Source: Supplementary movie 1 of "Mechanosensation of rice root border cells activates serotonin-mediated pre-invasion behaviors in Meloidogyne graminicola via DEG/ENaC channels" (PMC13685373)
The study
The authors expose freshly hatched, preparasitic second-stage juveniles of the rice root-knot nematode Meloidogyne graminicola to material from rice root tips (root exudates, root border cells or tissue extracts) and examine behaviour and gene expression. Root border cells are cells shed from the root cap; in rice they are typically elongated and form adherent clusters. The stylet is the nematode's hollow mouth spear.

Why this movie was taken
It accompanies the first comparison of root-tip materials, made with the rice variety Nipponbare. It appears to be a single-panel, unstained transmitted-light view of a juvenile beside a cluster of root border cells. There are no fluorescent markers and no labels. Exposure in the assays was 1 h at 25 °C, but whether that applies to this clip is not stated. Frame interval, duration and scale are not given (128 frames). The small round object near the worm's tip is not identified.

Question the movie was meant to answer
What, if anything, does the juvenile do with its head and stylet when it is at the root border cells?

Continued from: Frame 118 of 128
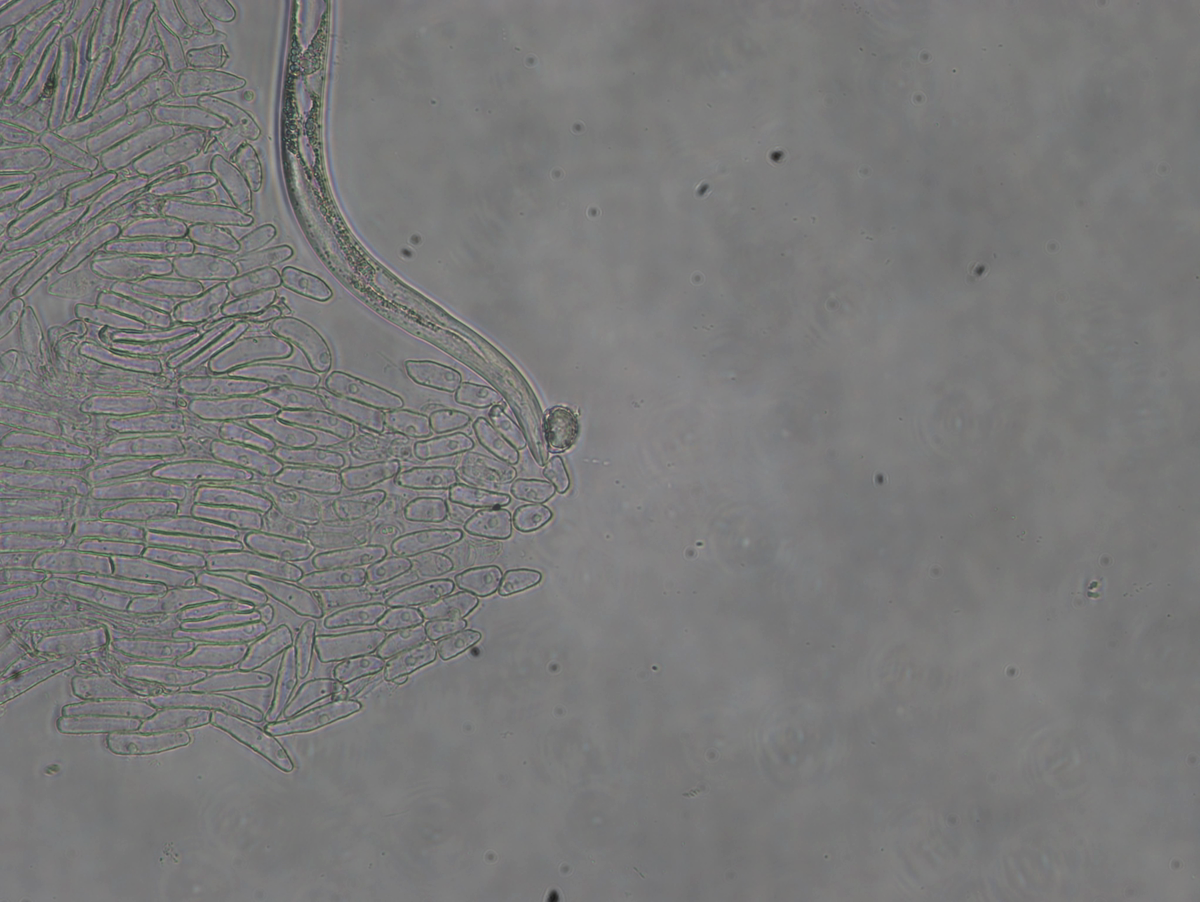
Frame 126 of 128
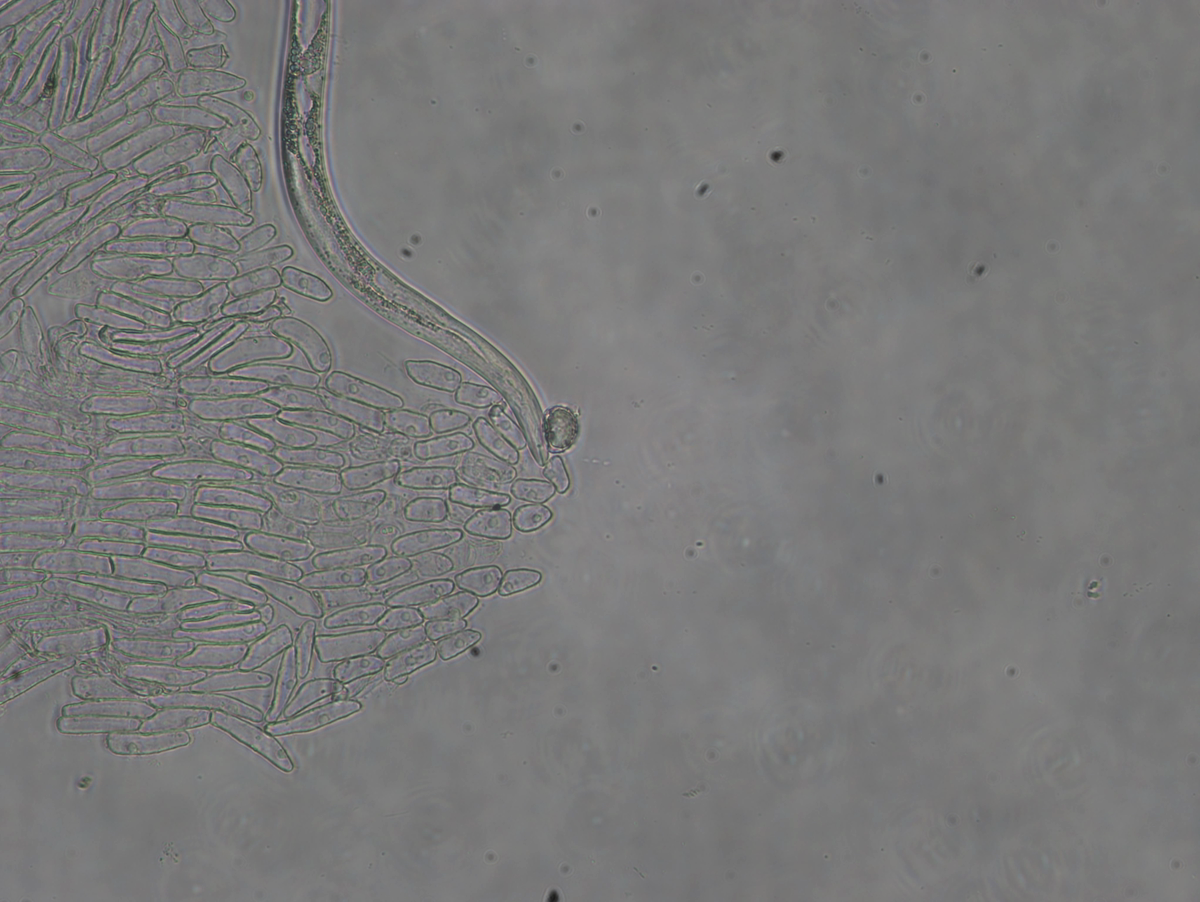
The juvenile is still probing almost to the end of the clip, with stylet strokes at frames 119, 122 and 126, the last caught with the knob fully forward. The strokes remain quick forward and slower back, and their length has not grown or faded, so neither fatigue nor progressive entry into a cell is apparent.

The paired particle beyond the raft's far margin drifts on, turning as it goes and travelling roughly half a border-cell length at an uneven pace. Weak fluid flow would explain this, although a microbe is possible. The nearby border cells neither sway nor separate, which fits cells held together by mucilage or stuck to the glass.

Across the frames examined, the juvenile combines a still head and trunk with repeated stylet thrusting at the border cells. That fits arousal of the stylet by root signals, but a worm kept without border cells would be needed to show it.

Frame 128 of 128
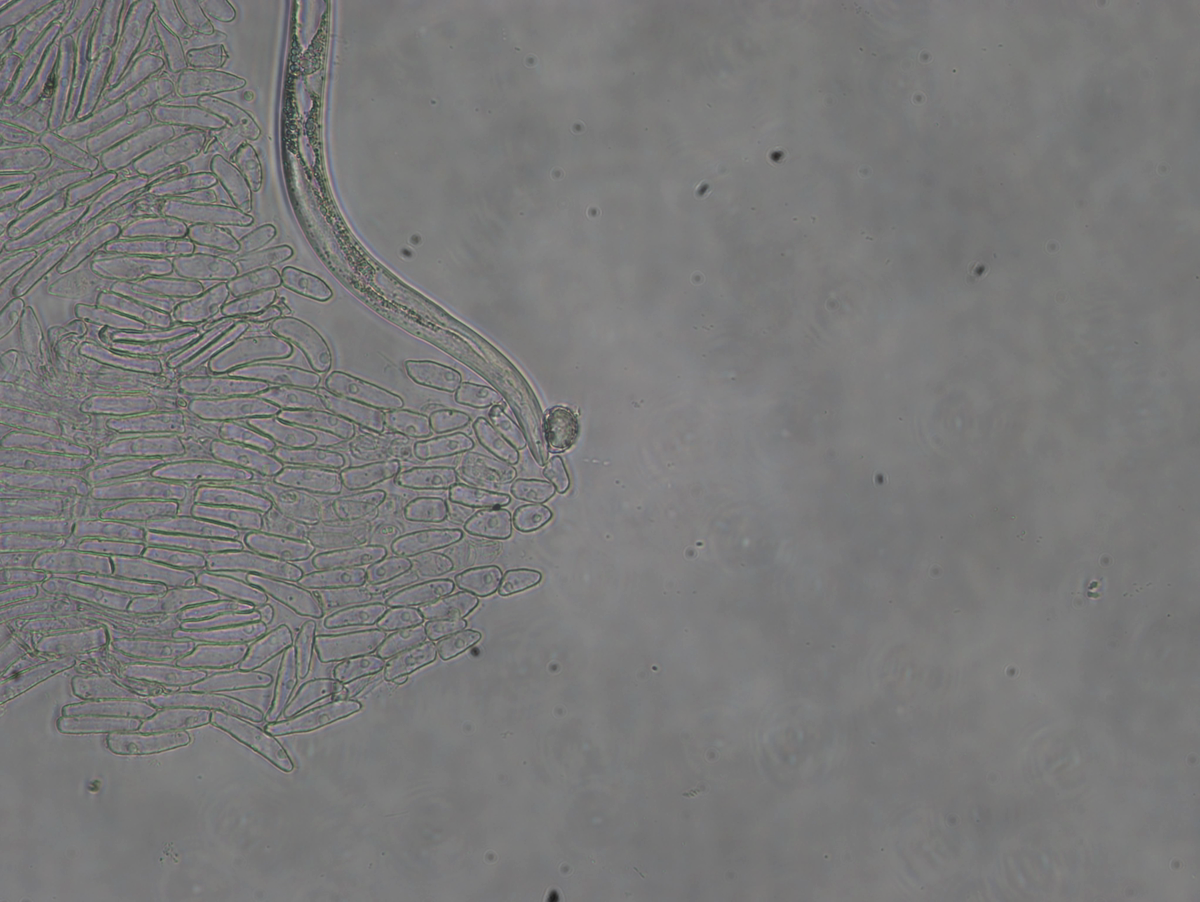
The juvenile ends the clip by drawing its stylet back. From fully forward at frame 126 the knob returns most of the way in one frame and reaches its rear position at frame 128, the slower recoil half of the stroke. The lips keep the same contact with the marginal border cells and the round object, and the touching cells keep their walls.

The particle beyond the raft's far margin continues inward in two small, similar steps, together about 5 µm on the scale given by the stylet. Steady one-way travel fits weak flow better than Brownian jitter, but a slow microbe could do the same.

The movie therefore documents sustained head contact with repeated, short stylet thrusts. It does not show head sweeping, visible exit of the stylet from the mouth or penetration of a border cell, and without a control it does not establish that the border cells caused the thrusting.

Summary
Rice roots shed border cells that stay joined in rafts, probably held by mucilage. A preparasitic *Meloidogyne graminicola* juvenile lives on stored lipid. In root-knot nematodes generally, head sense organs detect root chemicals, and the muscle-driven stylet probes and pierces plant walls.

From frame 1 to frame 128, the juvenile keeps its head among the outermost border cells, beside a round object, and thrusts its stylet again and again. The basal knob makes about 34 forward strokes, one every three to four frames, broken by short rests such as frames 99–102. Each stroke moves it about an eighth of the stylet's length, roughly 1.5 µm if the stylet is about 12.5 µm long [PMC9583412]. It is quick forward and slower back, as active protraction followed by probably elastic recoil would give. The pharyngeal lining behind the knob bends with it, but the median bulb does not visibly pump.

The head does not sweep, advance or withdraw, and the worm does not crawl. Its trunk only eases away from the raft by under a twentieth of its width. The touching border cells keep their walls, while small bodies inside many of them shift slowly. A particle beyond the raft's far margin drifts by from about frame 106, by weak flow or perhaps its own motility. No frame interval is given, so rates cannot be put in seconds.

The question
The movie answers the behavioural part. At the border cells the juvenile holds its head still and probes with its stylet repeatedly throughout the clip, as frames 4, 19, 73, 116 and 126 (forward) against frames 22, 76, 101 and 128 (back) show. It does not show the stylet leaving the mouth, piercing a cell or releasing secretion; a fine point or a transparent secretion could be missed. It also does not show cause. In other work, *Arabidopsis* root exudates made 66% of *M. incognita* juveniles thrust, against 11% in water [PMC3625231], so a response to root-cell signals is plausible, but there is no worm without border cells here, and touch or spontaneous thrusting remains possible.

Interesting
1. The juvenile separates two motor programmes: body-wall muscles rest while the stylet muscles cycle. Serotonin drives stylet thrusting in the cyst nematode *Globodera pallida* [PMC7556481], so border-cell signals might activate a similar pathway here. I am confident of the separation, but the pathway is a guess. Timed counts with and without border cells, and with reserpine, would test it.

2. The strokes keep the same length and the median bulb stays still, so this may be exploratory tapping before penetration or pumping begins. My confidence is moderate. Higher magnification of the stylet point, and a dye that enters wounded border cells, would show whether any stroke pierces a wall.

3. Many border cells have slowly moving contents while some are inert, and a crumpled cell end at the far margin changes shape around frames 77–92, away from the worm. The active cells are probably alive and could be secreting, although passive jitter could contribute. My confidence is moderate. Viability staining, and comparing live with killed border cells, would show whether thrusting needs active secretion.

4. The granular mid-body contains clear, elongated spaces that persist throughout. They could be merged lipid, vacuoles or, for one of them, the genital primordium. I am confident of the spaces, but not of their identity; lipid staining would test this.

